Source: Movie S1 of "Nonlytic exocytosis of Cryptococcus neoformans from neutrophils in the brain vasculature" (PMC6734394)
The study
The authors examine how mouse neutrophils interact with the encapsulated yeast Cryptococcus neoformans, using live imaging on a cultured brain endothelial monolayer (an in vitro blood-brain barrier model), flow cytometry and stained brain sections.

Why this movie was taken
To follow live neutrophils and the yeast they have taken up. Neutrophils purified from mouse bone marrow were prestained with anti-Gr-1 (red) and anti-F4/80 (blue, to identify monocytes/macrophages). Wild-type C. neoformans H99 was labelled with FITC (green). Both were added to a monolayer of mouse brain endothelial bEnd.3 cells (no label described) with anti-capsule antibody E1. After 1 h, nonadherent cells were washed off and confocal imaging began. Single merged panel, no drug treatment; one frame about every 30 s, played at 5 frames per second. The printed clock runs from 0 to 01:21:30 (h:min:s). A white arrow marks one neutrophil the authors follow. A scale bar is drawn without a value; the related figure gives 5 µm, but it is unsure that this applies here.

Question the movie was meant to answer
How do neutrophils and the yeast cells they have ingested behave over time?

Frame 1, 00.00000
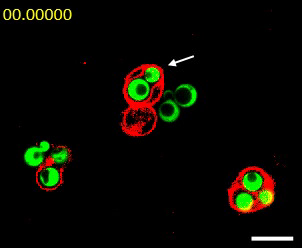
Neutrophils are short-lived phagocytes that normally engulf microbes into phagosomes and attack them with oxidants and granule proteins. *C. neoformans* resists uptake with its polysaccharide capsule; here antibody E1 coats the capsule, probably engaging neutrophil Fcγ receptors. The unlabelled bEnd.3 monolayer stands in for brain endothelium. The experiment asks what follows ingestion: killing, retention, yeast growth, escape or hand-over to another cell. In macrophages, cryptococci can leave without lysing the host.

After the hour of co-incubation, phagocytosis is already well advanced. Gr-1 outlines the neutrophils, and no F4/80 signal is evident, arguing against macrophages. The arrowed neutrophil holds two FITC-labelled yeasts and touches a second neutrophil with none in this plane. Three yeast profiles, one small and faint, lie outside this pair. Another neutrophil is packed with three yeasts, while a third group has one yeast tightly ringed by Gr-1, another only patchily surrounded, and one outside bearing an apparent bud.

The unlabelled gap around several ingested yeasts probably includes capsule as well as phagosomal space. FITC fills much of the ingested yeasts, sparing vacuole-like areas, but only rims the outside yeasts beside the pair. That might reflect dye entry into damaged cells, but the budding yeast outside is also filled, so FITC alone cannot report viability.

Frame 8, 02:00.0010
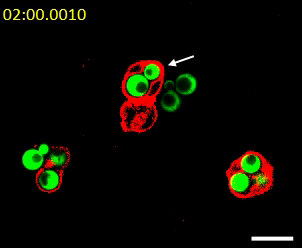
Ingestion has not immobilised these neutrophils. The yeast-free partner of the arrowed cell pushes a broad, ruffled lobe out on the side away from the free yeasts, then largely withdraws it. Such a cycle of extension and retraction is probably actin-driven probing. The partner neither takes up those yeasts nor leaves its neighbour, and the Gr-1-rich contact between the two persists. That contact could be simple adhesion, since no cargo crosses it.

The neutrophil with three yeasts shifts about a third of its own diameter, nearly all of it in the last minute, carrying its load as a unit. Because the other groups move differently, stage drift alone cannot explain this, although passive displacement remains possible. Its smallest yeast dims and brightens repeatedly, which fits movement through the focal plane better than digestion.

Both yeasts stay inside the arrowed neutrophil, where their vacuole-like areas change position, probably as the yeasts rotate or shift in depth. No yeast visibly escapes or lyses, and the bud outside does not measurably grow.

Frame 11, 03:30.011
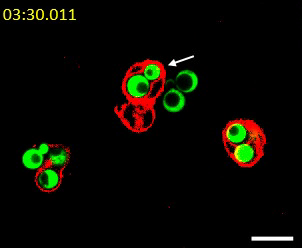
The heavily loaded neutrophil is now migrating with its ingested yeasts on board. It advances about two-thirds of its own diameter in 90 s, at a fairly even pace and toward the level of the arrowed pair, while its outline changes from rounded to angular to elongated. This persistence, while the other two groups hardly move, favours active crawling over the passive displacement left open earlier. Nothing here shows what guides it, so chemotaxis remains a guess. Its two larger yeasts swing around each other yet stay enclosed, probably because cytoplasmic flow and the changing cell shape rearrange the phagosomes. The third yeast fades to a hazy patch within Gr-1 signal, most likely by leaving focus.

The arrowed neutrophil keeps both yeasts and its contact, while its partner puts out a small hooked protrusion, again away from the free yeasts. One free yeast vanishes and returns brighter, so it is probably bobbing in depth and only loosely held. Neither neutrophil captures it.

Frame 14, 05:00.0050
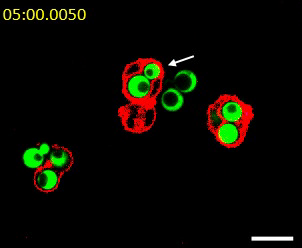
The loaded neutrophil keeps crawling with its cargo, which strengthens the case for active migration. It covers roughly half to two-thirds of its diameter again, and the gap to the free yeasts beside the arrowed pair shrinks by about half. Assuming a neutrophil about 10 µm wide, that is roughly 4 µm/min, modest for a neutrophil. Cargo bulk could slow it, but no unloaded crawling cell is here for comparison, and its route could still be chance.

Its two large yeasts swivel together without separating. The haze on one flank fades and a dim yeast-like profile appears on the opposite flank, perhaps the third yeast carried around or another at a different depth.

The arrowed neutrophil retains both yeasts. Its partner stretches the hook into a thin point, then draws it back to a blunt lobe, another unproductive probe. In the third group, the patchily surrounded yeast gains a clearer Gr-1 arc, more likely from better focus than fresh engulfment; the budding yeast stays outside.

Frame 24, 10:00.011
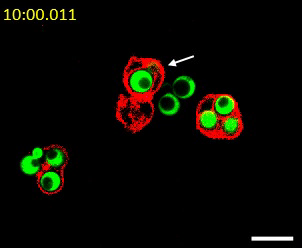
The loaded neutrophil loses its steady heading: it moves toward the free yeasts until about 07:30, backs away until about 09:00, then approaches again. It ends net closer, by roughly a fifth to a quarter of its diameter, but captures nothing. That reversal weakens the idea of sustained directed migration and fits local searching, though passive rocking remains possible.

At 06:00 this cell shows two large and two small, hazy yeast profiles at once, so its cargo is probably at least four yeasts rather than the three I counted. Different profiles then sharpen and fade as the load turns within the Gr-1 outline, and none is seen leaving.

In the arrowed neutrophil, the smaller yeast fades to a trace while the larger stays bright. Its partial recovery at 08:30 favours movement out of focus over lysis; FITC quenching in an acidifying phagosome is a less likely alternative. Neither its exit nor its transfer is visible. The partner remains attached and roughens its outer edge without taking up yeast.

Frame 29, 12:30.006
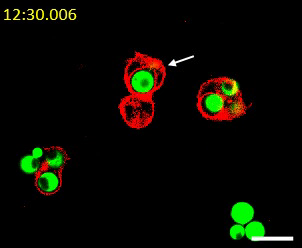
The loaded neutrophil comes within a fraction of its width of the nearest free yeast, captures nothing, and in the last 30 s swings away by about a quarter of its diameter. The free yeasts fade where they lie, one by 10:30 and the other around 12:00, with no contact or engulfment visible. They have probably lifted or drifted out of focus, since cryptococci are non-motile. Missed contact argues against efficient homing. Its cargo keeps turning through the focal plane, with no exit seen.

A cluster of three FITC-filled yeasts enters the field and advances as a unit. No Gr-1 signal surrounds them, so fluid flow or an unlabelled cell is probably moving them.

The arrowed neutrophil keeps its large yeast inside a Gr-1-lined ring, consistent with surface membrane carried into the phagosome wall. Its smaller yeast remains only a faint trace overlapping Gr-1, its fate unresolved. The attached partner becomes rounder and smoother, a pause in probing.

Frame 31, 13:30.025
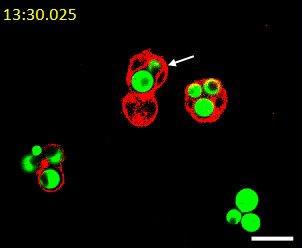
The arrowed neutrophil still holds its smaller yeast: the faint trace becomes a recognisable, though partial, FITC profile inside the Gr-1 outline, in the same place beside the larger yeast. That favours movement through the focal plane over lysis or exit.

The loaded neutrophil swings back toward the pair by about a third of its width. Midway, two of its yeasts appear largely outside its Gr-1 outline, yet 30 s later three sharp yeasts lie within it. Rapid expulsion and recapture would look like this, but the displaced yeasts already lie near where they end up, while Gr-1 lags near its former position. A jolt between marker scans, or a lurching cell seen at a glancing depth, is therefore more likely, so I would not call this escape.

The partner resumes probing, extending and retracting a pointed protrusion within a minute. The three free yeasts keep drifting and turning together, with no Gr-1 contact.

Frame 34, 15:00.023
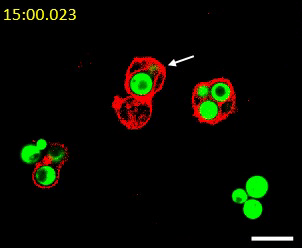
The loaded neutrophil keeps its cargo, which supports reading the earlier displacement as a jolt rather than escape: its three visible yeasts stay within the Gr-1 outline throughout. The cell eases away from the arrowed pair by about a fifth of its width. One yeast now shows a dark centre, probably its vacuole, while the smallest dims.

In the arrowed neutrophil, the smaller yeast fades in place to a trace again. Having recovered once, it is more likely tilting out of focus than being digested. The attached partner raises a bulge, flattens it and ends with a blunt knob, again capturing nothing.

In the third group, the outside yeast and its unenlarged bud turn in the same sense as the Gr-1-lined yeasts, suggesting a tether to this neutrophil. However, the distant free trio also turns this way as it drifts, so gentle fluid motion could contribute. No uptake or release is visible.

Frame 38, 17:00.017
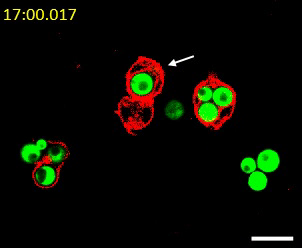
One free yeast returns to view in the gap between the loaded neutrophil and the arrowed pair, which supports the earlier reading that the free yeasts had left focus rather than been taken up. It is probably one of them: at 16:30 FITC briefly rims it as before, then it blurs again. Expulsion looks unlikely, because the loaded neutrophil keeps its three visible yeasts and the arrowed cell's faint smaller yeast coexists with it until 16:30. That trace is then lost at 17:00, most likely to focus.

The loaded neutrophil stays almost in place but stretches into blunt points at opposite ends, probably cortical actin remodelling without net crawling. Its smallest yeast sharpens and shows a vacuole-like area, so earlier dimming was not digestion. The partner retracts its knob and extends a hook away from the nearby yeast, again without capture.

The free trio pauses, then drifts about 0.6 of a neutrophil width, ending nearer the loaded cell and turning only about 20°. The third group stays put, so any flow is local.

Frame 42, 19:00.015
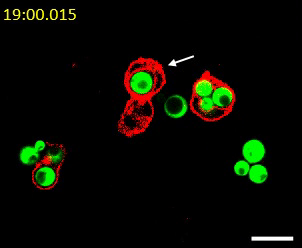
The loaded neutrophil is rearranging its cargo, still with no release visible. Around 18:00 its lower large yeast blurs while another appears beneath the Gr-1-rich blunt tip; four profiles are present at once, supporting the estimate of at least four ingested yeasts. The smallest stays between these two, so the load is probably tilting in depth as the cortex contracts and cytoplasm flows, rather than losing one yeast and capturing another.

The returning free yeast now keeps its FITC rim and dark interior, strengthening its match to an earlier free yeast. The gap to the loaded cell narrows to a sliver that unlabelled capsule could fill, so contact is possible, but no Gr-1 cup forms.

The partner smooths its hook, then elongates away from the arrowed neutrophil while still attached, probably pulling against that adhesion. The arrowed cell keeps its large yeast; its smaller one remains undetected, so its retention is unconfirmed. The free trio turns with little drift, and the outside bud does not visibly enlarge.

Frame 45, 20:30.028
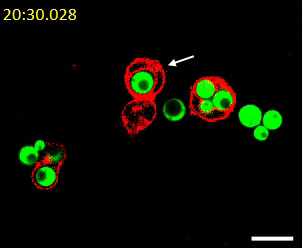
The three free yeasts are carried up to the loaded neutrophil as one unit. They cover about one neutrophil diameter in 90 s, turn through roughly 70°, and end a sliver from its Gr-1 edge. They keep their mutual spacing, so they are probably bound together, perhaps by E1 cross-linking their capsules, or held inside a cell without Gr-1 label. The neutrophil does not advance to meet them. The free yeast on its other side shifts only slightly, so broad flow now looks less likely than transport by an unlabelled cell, though local flow remains possible.

The loaded neutrophil draws in its blunt tip and rounds up, keeping three clear yeasts and a hazy one beneath. At 19:30 the free yeast beside it appears to touch its Gr-1 margin, then separates without a phagocytic cup, so contact alone does not trigger uptake.

The partner shortens, then extends a taper again. The arrowed neutrophil retains its large yeast; the smaller remains undetected. The outside bud is unchanged.

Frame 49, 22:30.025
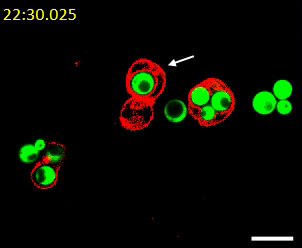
The loaded neutrophil loses its chance at the free trio without attempting uptake. The three yeasts linger beside it until about 21:30, then back off by a little under half its diameter, mostly within 30 s, while turning roughly 45° overall. Their spacing stays essentially fixed, so they behave as a rigid cluster, either stuck together or carried inside an unlabelled cell. Reversing after arrival rules out firm capture but fits a crawling carrier or local flow equally well, which weakens my preference for a carrier.

The neutrophil hardly moves, yet its visible cargo pivots slightly within the Gr-1 outline as a blunt tip forms at its lower margin, probably through cortical contraction. On its other side, its margin bulges almost against the rim-labelled yeast, again with no phagocytic cup, perhaps because space or appetite is limited by cargo.

The partner retracts its taper and rounds up, still attached. The arrowed cell retains its large yeast; the smaller remains undetected.

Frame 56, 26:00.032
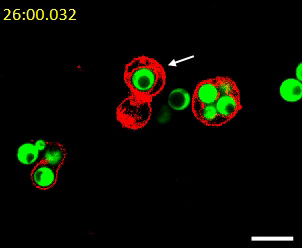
The neutrophils keep their cargo and let the nearby free yeasts go. The trio retreats about 0.6 of a neutrophil diameter from the loaded cell and begins to leave the field, about half of that in one step after 24:30. Neighbouring cells make no matching move. Local flow or an unlabelled carrier remain equally possible.

The free yeast between the neutrophils fades by 25:30. By 26:00 a rim-labelled yeast and a dim second profile are both visible. No expulsion precedes this, so they are probably the original free yeasts shifting in depth, still uneaten.

The loaded neutrophil smooths its lower tip and retains three clear yeasts, while a fourth brightens hazily under its Gr-1-rich side, again fitting at least four. In the arrowed cell, a faint haze beside the large yeast around 23:30–24:30 hints that the smaller yeast persists, but does not confirm it. Its attached partner pushes out a Gr-1-dense lobe.

In the third group, Gr-1 now outlines both inner yeasts in one pear shape, suggesting one neutrophil stretched around them. Better focus could explain this.

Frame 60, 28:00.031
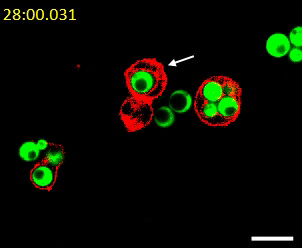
The neutrophils hold their ingested yeasts but still do not take up the free ones. Both rim-labelled yeasts now lie in focus side by side, the second sharpening by 27:30 with no expulsion visible, which supports identifying them as the original free pair shifting in depth. The smaller almost meets the partner neutrophil's margin, yet the partner forms no phagocytic cup and draws its Gr-1-dense lobe into a blunt point facing away.

The free trio does not leave after all. It travels about one neutrophil diameter along the field edge, turning roughly 60° after 26:30 with fixed spacing. A small Gr-1-positive fragment, if the same one at 27:00 and 27:30, drifts in a broadly similar direction but about five times as far as the trio does in those 30 s, while the nearby neutrophils hold still. Local flow therefore exists but is uneven, and it does not settle whether flow or an unlabelled carrier moves the trio.

The loaded neutrophil stays put with three clear yeasts and the hazy fourth. The arrowed cell retains its large yeast; its smaller one remains undetected. Gr-1's pear-shaped outline persists around the third group's two inner yeasts, strengthening the single-neutrophil reading.

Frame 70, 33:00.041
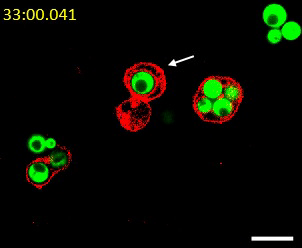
The loaded neutrophil contains at least four yeasts, now seen together: the hazy fourth sharpens inside the Gr-1 outline by 32:00, beside three that never leave, then softens slightly. No outside yeast enters, so depth movement explains this better than new uptake.

The third group supports the tether idea. The two inner yeasts and the outside yeast with its bud turn together by roughly 25°, about half of it before 29:30 and the rest gradually, whereas the distant trio makes most of its turn, and drifts nearly half a neutrophil diameter, after 32:00. That difference in timing modestly weakens shared flow; capsule adhesion or E1 bridging probably holds the outside yeast. A clearer two-lobed Gr-1 outline again fits one neutrophil stretched around two yeasts, but two closely apposed cells remain possible. The bud has not visibly enlarged.

The arrowed neutrophil keeps its large yeast; haze beside it around 29:30–30:30 modestly supports retention of the smaller one. The free pair fades where it lies, without engulfment, while the partner reshapes its Gr-1-dense lobe.

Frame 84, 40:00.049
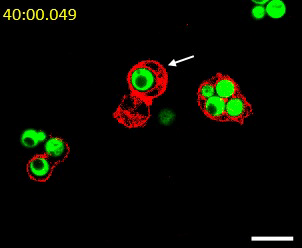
The loaded neutrophil rolls its cargo without losing any of it. All four yeasts are sharp at 34:00. The smallest then fades by 35:30 as the yeast opposite it shows a larger profile; by 40:00 the smallest is back and the opposite profile has shrunk. This seesaw, with a slow turn of roughly 55° in plane, fits a packed cluster tilting through the focal plane, not digestion or exit. The cell stays smooth until about 39:00, then quickly becomes ragged and pointed, probably through cortical actin activity.

The arrowed neutrophil keeps its large yeast, now close to one edge where the inner Gr-1 lining nearly meets the surface. It remains enclosed; the smaller yeast is undetected. A rim-labelled free yeast comes and goes in focus, uncaptured.

In the third group, the second inner yeast sharpens but lacks clear Gr-1 on its flank facing the budding yeast, so its engulfment may be incomplete. This weakens the fully enclosed, single-neutrophil reading. The bud has not visibly enlarged.

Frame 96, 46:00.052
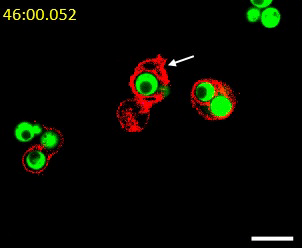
The arrowed neutrophil abruptly changes shape, and its smaller yeast has probably come back into view and is being pressed to its margin. The cell stays round until about 44:00, raises a small point around 44:30, then narrows and puts out a Gr-1-rich tip by 46:00, probably through actin-driven cortical contraction. FITC haze appears in the flank beside the large yeast from about 44:30–45:00, lies under a bulging Gr-1 edge at 45:30, and at 46:00 a dim profile straddles that edge. This outward progression suggests the start of an exit, although tilting into focus remains possible. The rim-labelled free yeast drops out of focus at 45:00 but is sharp again at 45:30 while the haze is inside the cell, so it is not the source. The large yeast remains enclosed.

The loaded neutrophil shifts about a quarter of its width toward this pair. Its smallest yeast fades by 41:00; another blurs, sharpens again at 43:00, then dims to diffuse FITC overlapping Gr-1, probably a glancing cut near its phagosome wall. Two yeasts stay sharp, with no exit seen.

The third group moves slightly as a unit, supporting the tether; its bud remains unenlarged.

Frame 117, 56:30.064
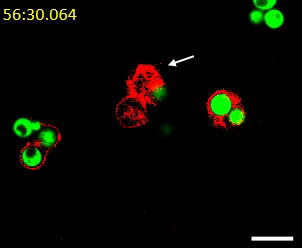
The arrowed neutrophil expels its cargo and survives, at least structurally: this is probably non-lytic exocytosis. At 46:30, just after its contraction, the large yeast is still ringed, but Gr-1 has thinned on the flank where the dim profile had lain. By 47:00 this yeast has moved over a quarter of a neutrophil width outward and lies beyond the margin, cradled by a Gr-1-lined hollow. A smaller yeast is faint farther out along the same line, then sharp at 47:30, so the dim profile at 46:00 was probably the smaller yeast leaving first. The loaded neighbour is a less likely source, since its own vacuolated yeast seems to reappear inside by 49:30. In macrophages, cryptococci leave when the phagosome fuses with the plasma membrane (PMC2920849); the open hollow fits that, but neither membrane fusion nor contractile force is reported here.

The emptied neutrophil keeps a continuous, ragged Gr-1 outline and its partner through 56:30, arguing against lysis. Hazy FITC persists at its margin, probably the large yeast adhering out of focus; the smaller is gone by 49:30. Neither neutrophil visibly takes them up.

The loaded neutrophil shifts slightly away and its profile shrinks by over a third, probably because the plane now cuts it nearer one surface. This can hide cargo: one to three yeasts show at a time, with no clear exit.

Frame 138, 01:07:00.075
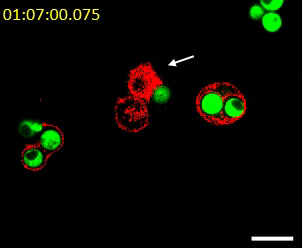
The expelled yeast stays attached to the arrowed neutrophil without being taken back. The earlier marginal haze resolves into one FITC-filled profile by about 1:00:00, just outside the Gr-1 edge, and it is still there at 1:07:00, supporting the reading of an adherent yeast out of focus. The neutrophil's Gr-1-dense flank tapers onto it but forms no cup; E1 and Fcγ receptors, or residual capsule adhesion, could hold it. The neutrophil keeps its outline and still changes shape about 20 min after release, further supporting non-lytic expulsion, though not proving viability.

The loaded neutrophil remains active. It broadens almost to a rim-labelled free yeast around 1:01:30, extends a Gr-1-rich tip away from it by 1:03:30, and presses directly against it at 1:04:00. Within a minute it draws back and rounds up without forming a cup or capturing it, so even firm contact does not trigger uptake. The free yeast fades from focus by 1:05:30. Inside, one yeast stays sharp while others dim and return, fitting a turning load with no release visible.

In the third group, the outside mother yeast dims beside its bud, probably by tilting; the bud has not clearly enlarged.

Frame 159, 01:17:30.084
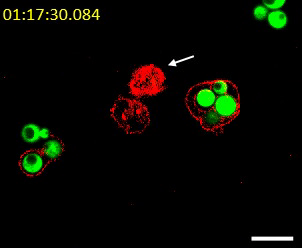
The arrowed neutrophil still touches the yeast it expelled, and its surface increasingly overlaps that yeast, but re-engulfment is not shown. From about 1:09:30 the yeast's FITC fades as it slides along the cell's margin, while Gr-1 speckles come and go over it, clearing at 1:15:00 and covering it again at 1:16:00. By 1:17:30 it is barely detectable. A forming cup would look like this, but the speckles never make a closed ring like the one that once held this yeast. Movement out of focus under the cell's edge fits better, because Gr-1 now covers most of the neutrophil's profile, as in a section grazing its surface. No detachment is seen.

The loaded neutrophil still holds at least four yeasts: three bright and one hazy at 1:17:30. Their return confirms that earlier disappearances were cargo turning in depth. The cell stays active, swelling out thin-walled, cargo-free lobes from about 1:12:30, becoming three-lobed around its yeasts at 1:14:00, elongating, then broadening with a ragged tip.

In the third group, the outside mother yeast sharpens as the neighbouring inner yeast blurs, supporting a tilting, tethered cluster. Its bud has not enlarged.

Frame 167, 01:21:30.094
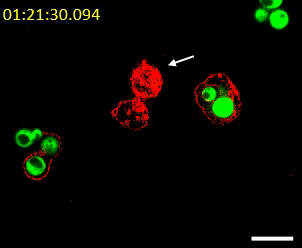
The movie ends with two fates for ingested yeast: the arrowed neutrophil has expelled both of its yeasts, while the loaded neutrophil retains cargo. No clear FITC returns in or beside the arrowed cell in this plane, but the authors' 3D reconstruction from the end of imaging shows two yeasts outside and beside this emptied neutrophil, so the adherent yeast had left focus rather than been recaptured. The cell raises a small Gr-1-positive point by 1:21:30, and its partner still reshapes, with Gr-1 gathering at their contact. Remodelling 34 min after release further supports non-lytic exocytosis.

The loaded neutrophil throws out rounded, cargo-free lobes on changing sides: two at 1:19:30, one at the opposite end at 1:21:00, largely withdrawn 30 s later. These resemble pressure-driven blebs, although actin-rich ruffles are possible. Four yeasts are visible at 1:18:00; two then blur. At 1:20:30 one hazy profile overlaps the Gr-1 edge and is gone by 1:21:30, with no yeast seen outside, so a turning load is likelier than release.

The tethered third group rotates together by about 20°. Its bud remains unchanged, but I should qualify earlier growth readings: FITC applied beforehand would miss newly made wall, so growth arrest is not established.

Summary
Neutrophils engulf antibody-coated cryptococci into phagosomes bounded by membrane drawn from their surface. Here uptake was largely complete at 0:00. The arrowed neutrophil held two yeasts beside an empty partner, another neutrophil held several, and a third group held two, one perhaps only partly enclosed.

From about 1:30 to 6:00 the loaded neutrophil crawled toward the pair with its cargo. It then mostly stayed nearby, changing shape while at least four yeasts (all seen at 33:00, 40:00 and 1:18:00) turned through focus. Free yeasts came close or touched neutrophils around 19:30–22:30 and 1:01:30–1:04:00, without visible capture.

The arrowed neutrophil kept its large yeast in a Gr-1-lined ring through 46:30, while the smaller one went in and out of view. The cell contracted around 44:30–46:00 as a small FITC profile moved to its margin. Between 46:30 and 47:00 the large yeast passed outside, with a smaller one beyond it that was sharp at 47:30. The large yeast probably stayed attached, in view until about 1:15:00 and then fading under a Gr-1-covered edge. The neutrophil kept its outline and was still changing shape at 1:21:30.

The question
Ingested yeasts can be retained and carried for over an hour, or expelled by a neutrophil that stays structurally intact. Frames from 46:30 to 47:00 show the large yeast's exit, and those to 1:21:30 show the neutrophil remodelling without lysis, so non-lytic exocytosis is the best reading. Exit of the smaller yeast rests on its outward progression from 45:00 to 47:30. The authors' 3D reconstruction from the end of imaging shows two yeasts outside the emptied neutrophil, which supports expulsion of both and argues against recapture. Frames at 33:00, 40:00 and 1:18:00 show retention in the loaded neutrophil. One optical plane, one expelling cell and no viability markers leave frequency, mechanism, yeast survival and neutrophil viability open. No transfer to another cell was seen.

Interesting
First, the arrowed neutrophil contracted just before expulsion, and both yeasts apparently left within 90 s. Cortical force may drive release, perhaps from a shared or fused compartment. The timing is fairly clear, but the cause is a guess. In macrophages, release follows fusion of the phagosome with the plasma membrane, actin cages seem to oppose it and depolymerising actin enhances it (PMC2920849), so contraction here could equally accompany release without driving it. Actin and phagosome-membrane reporters, faster z-stacks and separate myosin and actin inhibitors would test it.

Second, even the partner with no visible cargo took up no neighbouring yeast, and the expelled yeast was not visibly re-engulfed while it remained attached. Capsule architecture, sparse E1 or reduced neutrophil responsiveness could explain this. I am confident that no capture was visible, but not why. Labelled E1, acapsular yeast and fresh re-opsonisation would help separate these.

Third, FITC filled the ingested yeasts but only rimmed the free pair. Dye entry into damaged yeasts is possible, but the free trio and the tethered budding yeast were also filled, so I have low confidence that it reports ingestion or killing. Viability dyes and regrowth of sorted rimmed and filled yeasts would test it.

